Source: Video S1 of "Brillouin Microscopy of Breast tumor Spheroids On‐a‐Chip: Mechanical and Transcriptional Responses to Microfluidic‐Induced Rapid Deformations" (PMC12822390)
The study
The authors send spheroids of MCF10.DCIS.com cells (a human model of breast ductal carcinoma in situ, about 100 cells seeded per spheroid) through microfluidic devices that deform them, and test how this affects their mechanics, nuclei, gene expression and invasion.

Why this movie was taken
It is part of the basic description of the deformation device, in which narrow channels (40 µm wide, 190 µm high, 300 µm long) alternate with wide ones (200 µm), eight constrictions in all; only the first few are in view. The spheroid, untreated if this is Video S1, is introduced in culture medium at 3 ml/h. Single brightfield panel seen from above, no fluorescent marker, 5x objective. The printed clock runs from 0.00 to 0.87 s over 146 frames, about 6 ms apart. Scale bar 100 µm.

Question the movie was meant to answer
How do the shape and speed of a spheroid behave as it travels through a series of constrictions?

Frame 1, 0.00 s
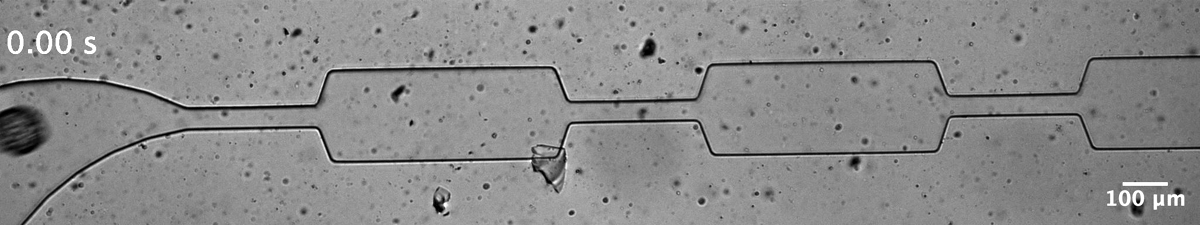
The spheroid is a small model tumour: MCF10.DCIS.com breast carcinoma cells packed together and probably held by cadherin junctions, cortical actomyosin and some matrix between cells. In other cell aggregates, such tissue responds to fast loading mostly as an elastic solid, because cells stretch and nuclei strain within milliseconds, whereas neighbour exchange and cytoskeletal remodelling take seconds to minutes or longer. Fluid pushed out of the cells or the spaces between them could add slower, viscous losses. The device tests this by driving the aggregate with medium through alternating 40 µm constrictions and 200 µm chambers, asking how far it deforms, how quickly it rounds up and whether repeated squeezing leaves a lasting change.

At this moment the spheroid is still unconfined in the inlet funnel, nearly round and roughly 110 µm across, so its cells have not yet been loaded by the walls. It must narrow to less than half its width to enter the first constriction. The channel is 190 µm high, so the tissue can bulge vertically as well as lengthen, and that vertical bulge is hidden from this top view. The spheroid's streaked interior is probably motion blur, suggesting that flow is already carrying it; individual cells cannot be resolved.

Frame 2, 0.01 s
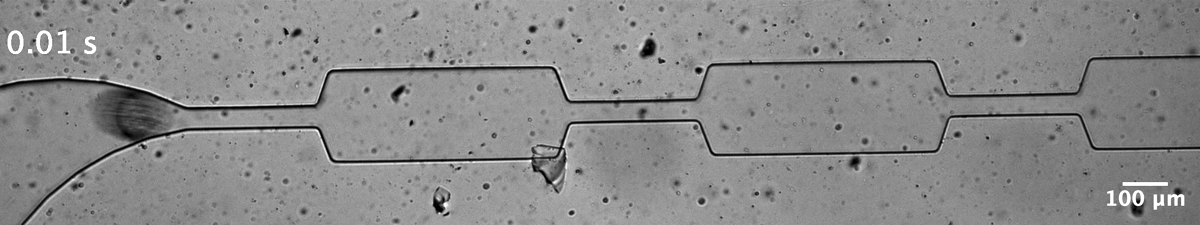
The spheroid has been swept down the funnel and is now meeting the converging walls, so its outer cells are probably taking their first wall load. Its front has advanced about 260 µm in one 6 ms step, or some 40-45 mm/s. That is well above the mean speed expected for medium at 3 ml/h over most of this wide funnel, roughly 15-30 mm/s, but fits a body riding near the fast centre of the stream, so until now the aggregate has probably been carried passively, with little resistance.

The front is beginning to taper into the throat, while the body remains about as wide as before. The apparent lengthening should not be read as tissue strain: the faint rear is probably motion blur behind a denser, roughly spheroid-sized body. That pattern could mean the spheroid slowed during the exposure as it reached the walls. Further entry would require the leading cells and their junctions to deform under pressure building behind the aggregate.

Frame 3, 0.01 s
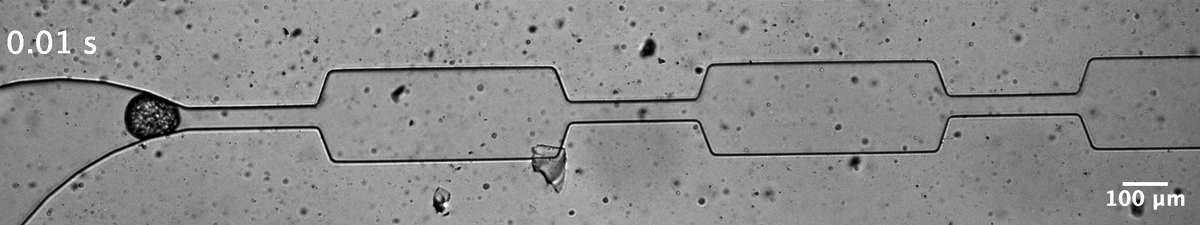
The spheroid has braked almost to a stop in the funnel mouth, where wall resistance now largely balances the pressure and drag of the medium. Its outline and granular interior are sharp, so it barely moved during this exposure. It advanced only some 15-20 µm in about 6 ms, roughly 3 mm/s, which supports the earlier inference that it slowed on reaching the walls.

The aggregate is now a blunt wedge about 120 µm long and 105 µm wide: its flanks follow both walls, its front narrows toward the throat, and its rear stays rounded. This modest, coherent change suggests that flank and leading cells are being compressed while junctions and cortical tension hold the tissue together, with no cells visibly shed. The front remains just outside the parallel-walled constriction, so the main squeeze is still ahead. Because the channel is probably taller than the spheroid, medium may leak above and below it, limiting the driving pressure.

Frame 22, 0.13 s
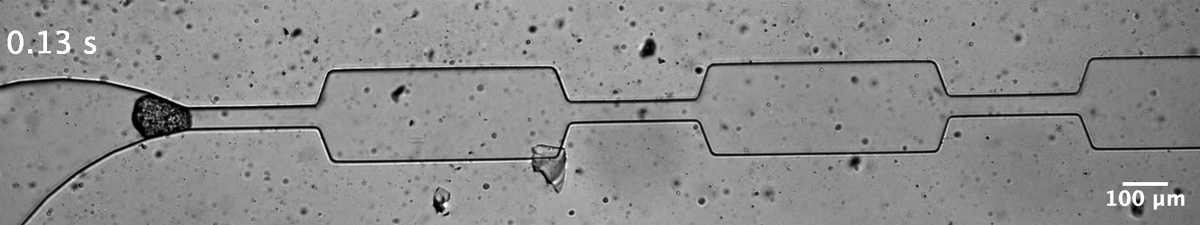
The spheroid is now wedged in the throat and, after shifting in its seat, is yielding ever more slowly, like viscoelastic tissue under sustained load. Its front advances about 25 µm, mostly in the first 60 ms; over the final 40 ms it creeps only about 4 µm, leaving the blunt tip just inside the constriction. This refines the earlier expectation of an almost instantaneous elastic response: slower losses, perhaps from cytoplasm, intercellular fluid or wall friction, act over tens of milliseconds.

Between 0.05 and 0.07 s, the rear moves abruptly forward by about 11 µm and changes from a dome to a flatter, angular face. Just before this, the speckled interior drifts backward while the outline hardly moves; it then changes pattern completely and afterwards stays almost fixed. A roll that reseats the aggregate is therefore the likeliest reading, though upstream pressure may also push rear cells into the body. The spheroid lengthens to about 134 µm, shortens with this shift, and ends near 130 µm long and 95 µm wide.

Medium is not blocked: at 0.10-0.13 s a cell-sized speck from upstream slips past the jammed tissue, presumably above or below it, covering about 570 µm in 6 ms. The near-stall suggests that elastic resistance and wall contact nearly balance a driving force limited by this bypass. The spheroid remains cohesive.

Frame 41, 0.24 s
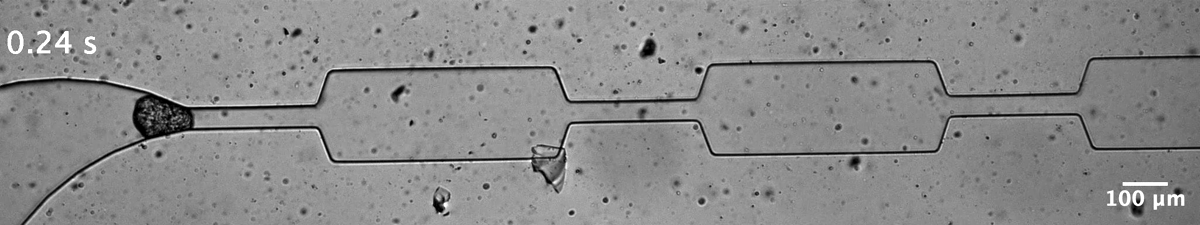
The spheroid remains jammed at the throat, with its tissue now creeping rather than flowing in. Over about 110 ms its front gains about 5 µm and its rear about 2 µm, a drift of roughly 50 µm/s at the front that slows through the interval and is nearly a thousand times slower than its approach. The aggregate keeps its wedge shape and its interior pattern barely changes, so it has neither sprung back, broken through nor rolled again.

Compressed cells and nuclei, held by their junctions, probably carry most of the load elastically, while slow cytoplasmic shear, fluid redistribution or slipping at the wall allows the small advance. The front outpaces the rear, so at least part of it is stretch. Active actomyosin remodelling or cell rearrangement is unlikely to contribute much in a tenth of a second.

Medium continues to bypass the tissue: the speck that slipped past the plug is carried on through both chambers at about 30 mm/s, close to what the full 3 ml/h would give at its distance from the midline. Early in the stall the tissue therefore probably resists a limited pressure, not a fully dammed flow. The spheroid stays cohesive, and full entry will need greater pressure, more softening or a loss of wall grip.

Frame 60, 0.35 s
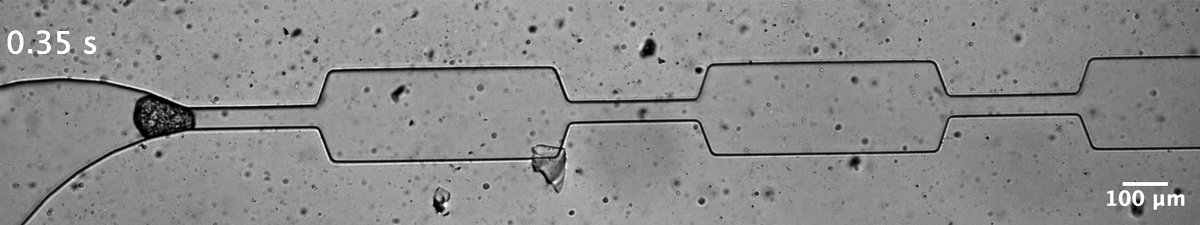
The spheroid is still held in the throat, and its tissue is now yielding more slowly than in any earlier interval, but it has not stopped. Over about 110 ms its front moves forward about 3 µm and its rear about 1 µm, so the front creeps at roughly 30 µm/s, some 60% of its speed in the preceding interval. Its wedge shape, rear contour and interior pattern are otherwise almost unchanged, and no cells visibly detach.

Compressed cells, nuclei and junctions probably carry nearly all the load elastically. The remaining creep is small but fairly steady, so this is not a clear strain plateau. In other spheroids drawn into microfluidic channels, a fast elastic entry is likewise followed by slow viscous advance without a plateau, though over seconds to minutes [PMC10045894]. Slip on the walls or a changing driving pressure could also set the rate, so the stall alone does not measure stiffness. The front advances more than the rear, so at least part of the drift is the tissue still lengthening, by about 2 µm, and not only sliding. The spheroid's cells therefore experience a sustained squeeze of over 0.3 s, much longer than its rapid approach.

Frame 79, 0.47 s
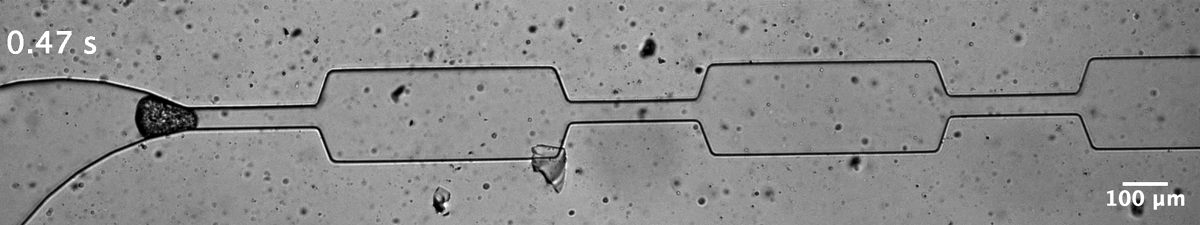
The spheroid has begun to yield faster again after its near-stall. Until about 0.42 s its front keeps creeping at some 30 µm/s, as before; over the last 40-50 ms both ends speed up, the front reaching about 0.1 mm/s. Across the interval the front gains 5-6 µm and the rear 4-5 µm, still far slower than the approach.

A simple viscoelastic solid under constant load should only keep slowing, so something has probably changed: rising pressure behind the plug, loss of wall grip, or softening as cells and junctions strain. Faint specks still move through the second chamber at 0.38-0.40 s, so medium has not been shut off, but this does not reveal the pressure. The granular interior gradually changes pattern over the same late phase, and the angular rear becomes smoother. This suggests cells shifting or deforming within the body, though a slight roll or a change in focal height would look similar. During the speed-up front and rear move together with no further lengthening, which favours sliding. The tissue remains cohesive, and most of it is still outside the constriction.

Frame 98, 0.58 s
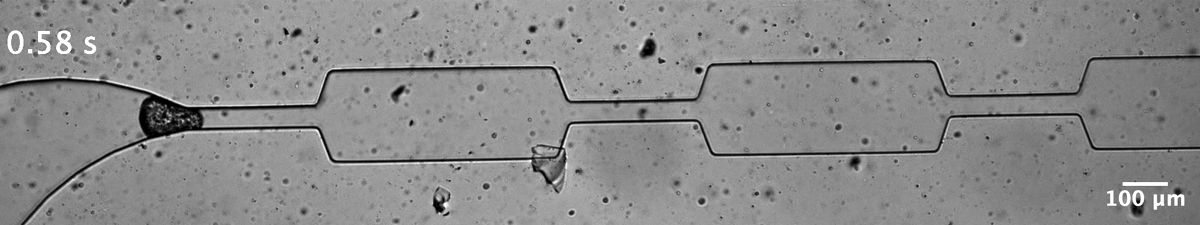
The spheroid is now creeping steadily into the constriction, so the renewed yielding was not a brief slip. Its front gains about 12 µm and its rear about 9 µm, roughly 0.1 mm/s at the front, with no return to a stall. The leading tissue now forms a short, blunt nose roughly 30-35 µm into the parallel-walled channel.

Front and rear both advance, but the front slightly more, so wall sliding probably accounts for most of the movement, with a few micrometres of stretch as leading cells and their nuclei are squeezed. The coarse interior texture mostly travels with the body, giving no clear sign of large-scale cell rearrangement. The rear has become a smoother dome, perhaps because the flanks are pulled inward as the tissue slides down the narrowing funnel; a slight roll could look similar. Another small speck drifts along the funnel wall toward the throat at roughly 10 mm/s, so medium is still flowing while the tissue creeps. Rising upstream pressure, weaker wall grip and gradual softening all remain possible drivers. The tissue stays cohesive, with most of it still outside.

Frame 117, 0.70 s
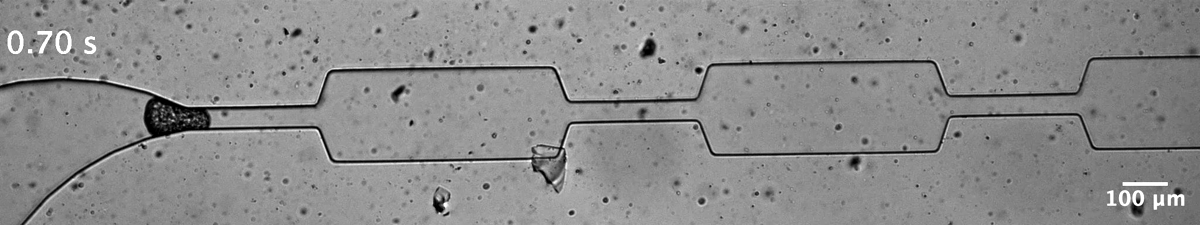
The spheroid's entry is now accelerating: its front gains about 16 µm and its rear about 11 µm, roughly 1.5 times the previous interval's advance, with somewhat more in the second half. The leading tissue forms a nose about 50 µm long that fills the 40 µm channel from side to side. Only a few cells fit across this width, so cells and nuclei there are probably strongly compressed sideways, while those in the rear bulb are still about 80-85 µm across.

The aggregate lengthens by only about 5 µm, so most of the advance remains sliding combined with gradual reshaping along the funnel walls. Much of the granular pattern moves forward with the body, without clear cell rearrangement. The speeding-up favours a progressive loss of resistance or rising drive over simple passive creep under constant load. As the nose plugs more of the channel, upstream pressure could build; lubrication at the wall or strain softening would look the same. The tissue stays cohesive, with its bulky rear yet to enter.

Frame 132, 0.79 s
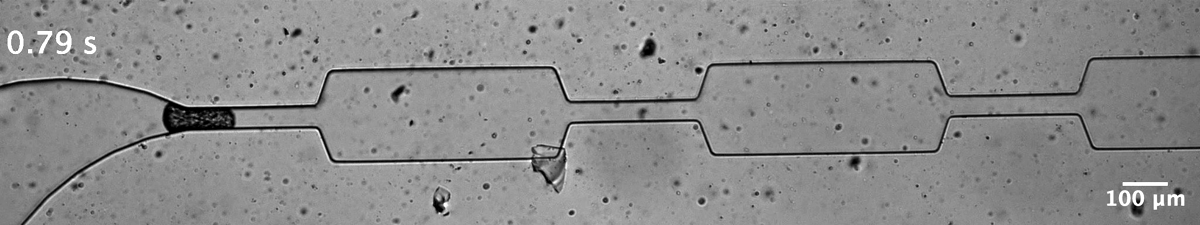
The spheroid is breaking through: most of its tissue is now inside the constriction, and entry is speeding up sharply. Its front gains about 55 µm and its rear about 40 µm, rising from roughly 0.3 mm/s to more than 1 mm/s in the last 10-20 ms. The body stretches from about 146 to 160 µm, while the rear bulb shrinks from about 85 to 60-65 µm across, so its cells are now being squeezed nearly as narrow as the leading ones.

This runaway probably has a geometric cause: as the bulb gets smaller, less tissue remains to be deformed and the funnel walls push back less. Better sealing, wall lubrication or strain softening could add to it. The granular interior now looks drawn out along the channel and converges from the bulb, as expected if cells elongate with the flow of tissue, though motion blur may contribute. Junctions apparently hold, since no cells visibly detach despite the faster strain.

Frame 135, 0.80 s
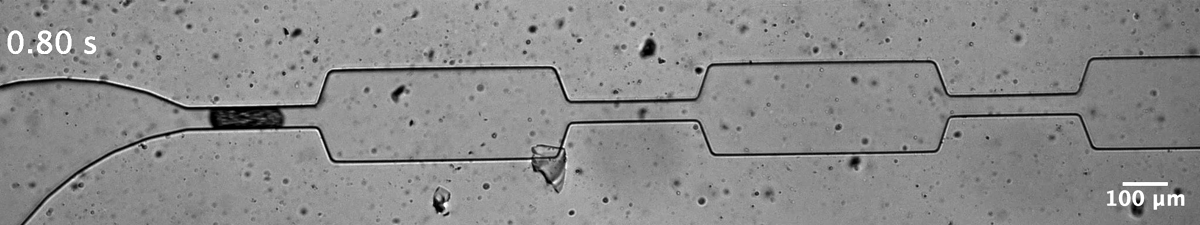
The spheroid has cleared the throat: its last bulging cells are squeezed into the channel and the whole aggregate now slides as a plug about 40 µm wide. Its front speeds up from roughly 3 to 8 mm/s in under 20 ms, and its rear soon matches it. The length stays near 160 µm, so the motion is now mostly sliding with little further stretch along the channel. This supports the geometric explanation for the breakthrough: with no tissue left to narrow, mainly wall friction and fluid drag remain.

A 110 µm sphere squeezed to this width and length would conserve volume only if it stands roughly 110-150 µm tall, so its cells probably bulge vertically. Medium could still leak past, fitting a plug much slower than the roughly 110 mm/s mean flow expected here. The interior streaks lengthen as speed rises but length does not, so motion blur probably explains more of them than I suggested earlier. The tissue stays cohesive.

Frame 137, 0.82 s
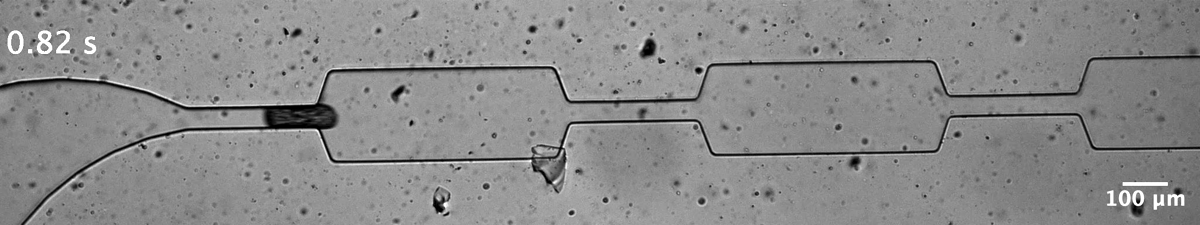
The spheroid is starting to emerge from the first constriction, and its leading cells spring outward almost as soon as the walls release them. The front crosses the exit within the last few milliseconds and projects roughly 40 µm into the wide chamber, where the nose is already a rounded cap about 50-55 µm across, slightly wider than the tissue still confined behind it. Recovery this fast must be mostly passive: compressed cells, nuclei and junctions probably kept stored elastic strain even though the leading tissue was squeezed for several tenths of a second. Tissue bulging vertically may be moving back sideways, but this view cannot show it.

Front and rear still advance together, speeding up from about 9 to 10-11 mm/s, with length unchanged near 160 µm. The aggregate therefore slides out without yet shortening, probably helped by shrinking wall contact. The rear remains narrow, so recovery is only local, and no cells visibly detach.

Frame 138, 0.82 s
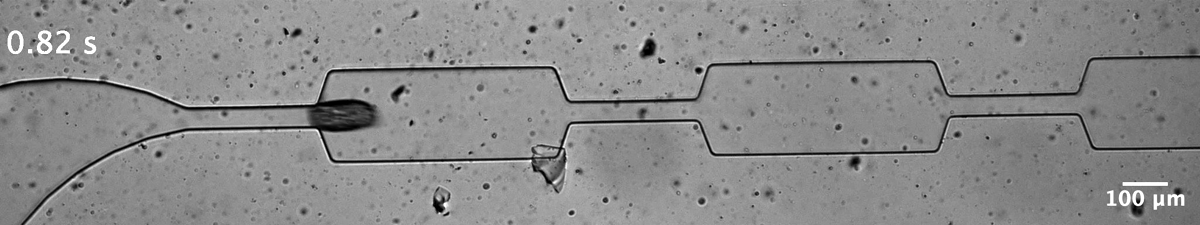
The spheroid is being released from the first constriction, and its freed cells are springing outward faster than any active cell response could manage. In roughly 6 ms nearly all of the body has moved into the wide chamber, leaving only about 15-20 µm of its rear between the walls. The released part has widened from about 54 to 68 µm, while the rear is still near channel width.

The length has now begun to fall, from about 158 to 146 µm, so the tissue is shortening as it widens, as expected when elastically stretched cells, nuclei and junctions recoil. Recovery is only partial, since the spheroid was about 105-110 µm wide before entry; slower viscous losses probably hold back the rest. Front and rear each advance about 90-95 µm, near 15 mm/s, faster than before, as wall friction disappears and the spheroid approaches the roughly 22 mm/s mean flow expected in the chamber. No cells visibly detach; motion blur softens both ends.

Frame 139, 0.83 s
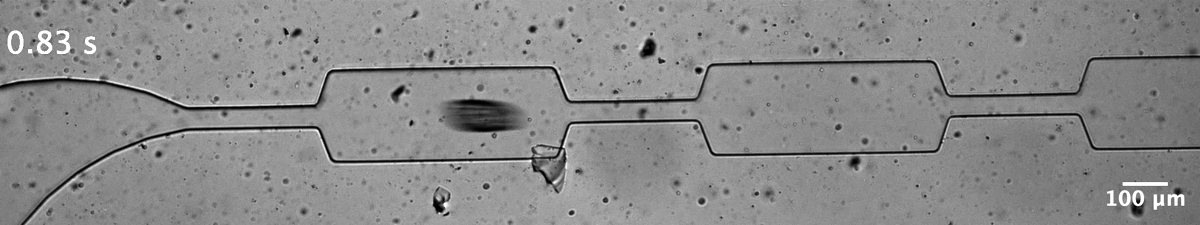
The spheroid is now drifting free in the first chamber, but its tissue has recovered only partly: the quick outward spring has nearly stopped, and the body is still drawn out along the flow. Its width, which motion blur along the channel hardly affects, is about 70 µm, little more than the 68 µm just after release and well below the original 105-110 µm. This suggests two phases: stretched cells, nuclei and junctions first recoil elastically, then cytoplasm and intercellular fluid hold back the remaining recovery. Tissue could also be changing height out of view.

The aggregate advances about 300 µm in 6 ms, roughly 50 mm/s. That is more than twice the 22 mm/s mean expected at 3 ml/h and at or slightly above the roughly 45 mm/s expected along the chamber's fast centre. The medium therefore carries it with little wall drag, and pressure stored behind the jam may briefly lift the flow above its set rate. Its apparent 190 µm length includes substantial blur, so it does not show renewed stretching. No cells visibly detach. The leading cells are already approaching the next taper, leaving little time for rounding.

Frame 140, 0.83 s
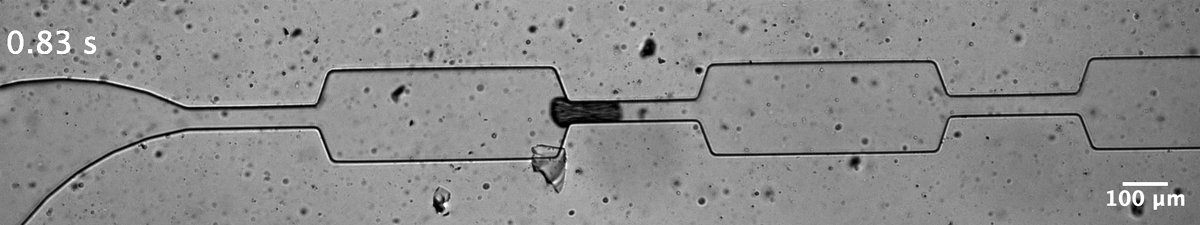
The spheroid is entering the second constriction far more readily than the first: within a single 6 ms step, about three quarters of it is inside, whereas the first entry took roughly 0.8 s. A likely reason is incomplete recovery. The tissue arrives only about 70 µm wide instead of 105-110 µm, and already elongated, so its cells and nuclei need much less further narrowing. Strain softening or a higher driving pressure could add to this.

The leading 115-120 µm of tissue now fills the channel, while the last 40 µm or so forms a rounded bulb still about 68 µm across. The total length is near 157 µm, similar to the first passage. The sharper outline suggests the body is slowing as wall contact returns. With so little blur, the fine streaks along its interior probably reflect cells and their boundaries drawn out with the flow, so my earlier attribution of most streaking to motion was probably too strong. No cells visibly detach.

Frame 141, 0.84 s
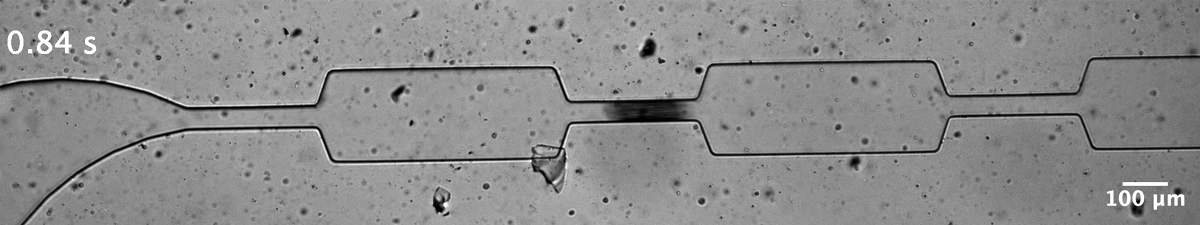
The spheroid has pulled its last bulging cells into the second constriction and is sliding through as a plug, with its front almost at the exit. Its rear narrows from about 68 to 40 µm in one 6 ms step, whereas the larger rear bulb at the first throat took tens of milliseconds to collapse. Cells that have kept part of their elongated shape, and perhaps softened junctions, probably need little further deformation.

The front advances roughly 160 µm, about 25 mm/s, well over twice the 8-11 mm/s late in the first passage. Lower wall resistance would explain this, although a higher driving pressure is possible. The plug is still slower than the roughly 110 mm/s mean flow expected here, so medium probably still leaks past it. Its apparent 200 µm length includes about 40 µm of blur at the rear, so the tissue is probably still near 160 µm long, and the straight interior streaks say little about cell shape here. No cells visibly detach.

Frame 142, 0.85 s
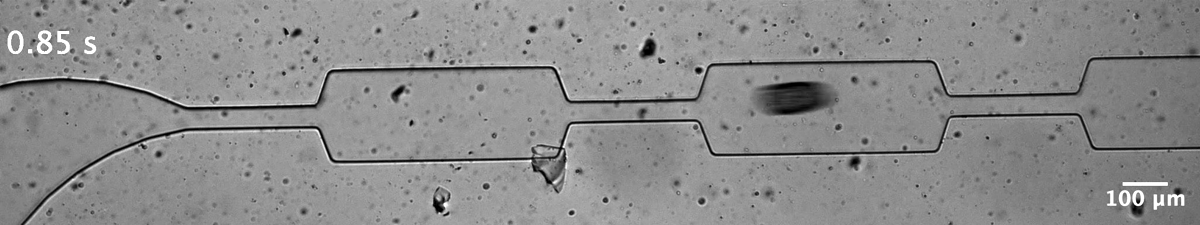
The spheroid has left the second constriction and sprung outward again, with its freed cells widening the body from about 40 to 70 µm within one 6 ms step. That is almost exactly its width in the first chamber, and still well short of the original 105-110 µm. The second squeeze therefore drew on a rapid, largely reversible elastic response, probably from cells, nuclei and junctions, without visibly adding to the remaining narrowing. The unrecovered part probably built up during the long first squeeze and needs more time to relax.

The aggregate advances about 300 µm or slightly more, some 50-55 mm/s, as in the first chamber, so medium carries it freely again. Its apparent length near 195 µm includes roughly 40-50 µm of motion blur, leaving perhaps 150 µm of tissue.

The spheroid is now slightly tilted and about 20 µm off the midline. Uneven shear across the chamber could rotate or skew it, though asymmetric release is equally possible. No cells visibly detach.

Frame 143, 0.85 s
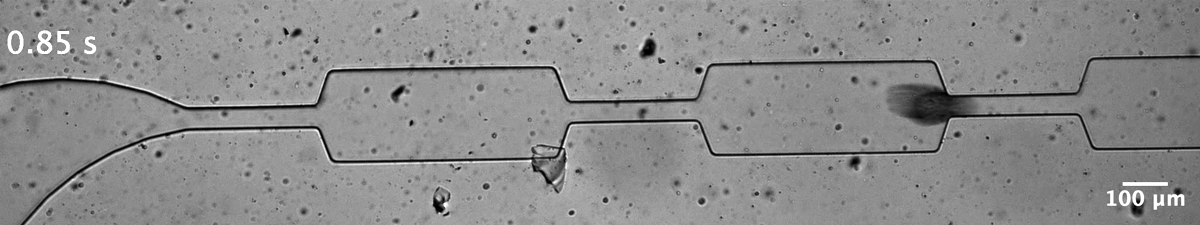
The spheroid has crossed the second chamber in one 6 ms step and is already being squeezed into the third constriction, so its cells get only about 10 ms of freedom before being loaded again. It advances about 300 µm, or roughly 50 mm/s, carried by the medium. Its leading cells now taper to fit the 40 µm throat, with perhaps 50-60 µm of the nose inside.

The tissue shifts back toward the midline, as expected when the converging stream and walls steer an off-centre body into the opening. The part still outside looks about 80-90 µm wide, but sideways motion or rotation during the exposure could broaden it, so this is weak evidence for further rounding; rear cells piling up behind the braking front could also widen it. A faint rear behind a dense core repeats the pattern of the first arrival, suggesting abrupt slowing on wall contact. Entry without a long stall still fits a partly elongated, perhaps softened, aggregate. No cells visibly detach.

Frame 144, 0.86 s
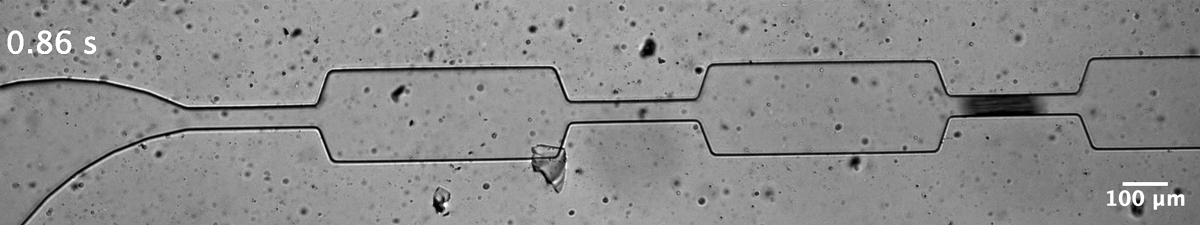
The spheroid has been drawn wholly into the third constriction, its cells squeezed to the 40 µm channel width for the third time, again without a visible stall. In one 6 ms step, the bulging rear that was still in the chamber has passed the throat. The front advances about 160 µm, roughly 25 mm/s, much as in the second passage, and now lies perhaps 70-80 µm short of the exit.

The dense body is near 160 µm long, with blur at both ends, so the squeezed shape matches the earlier two. The second and third entries thus look alike, and only the first was slow. This suggests that most of the change in resistance came with the first squeeze, through retained elongation and perhaps softened junctions, although two rapid passages are too coarsely timed to exclude further softening. Motion contributes to the straight interior streaks, so they are weak evidence for cell alignment. The tissue remains cohesive, with no clearly detached cells.

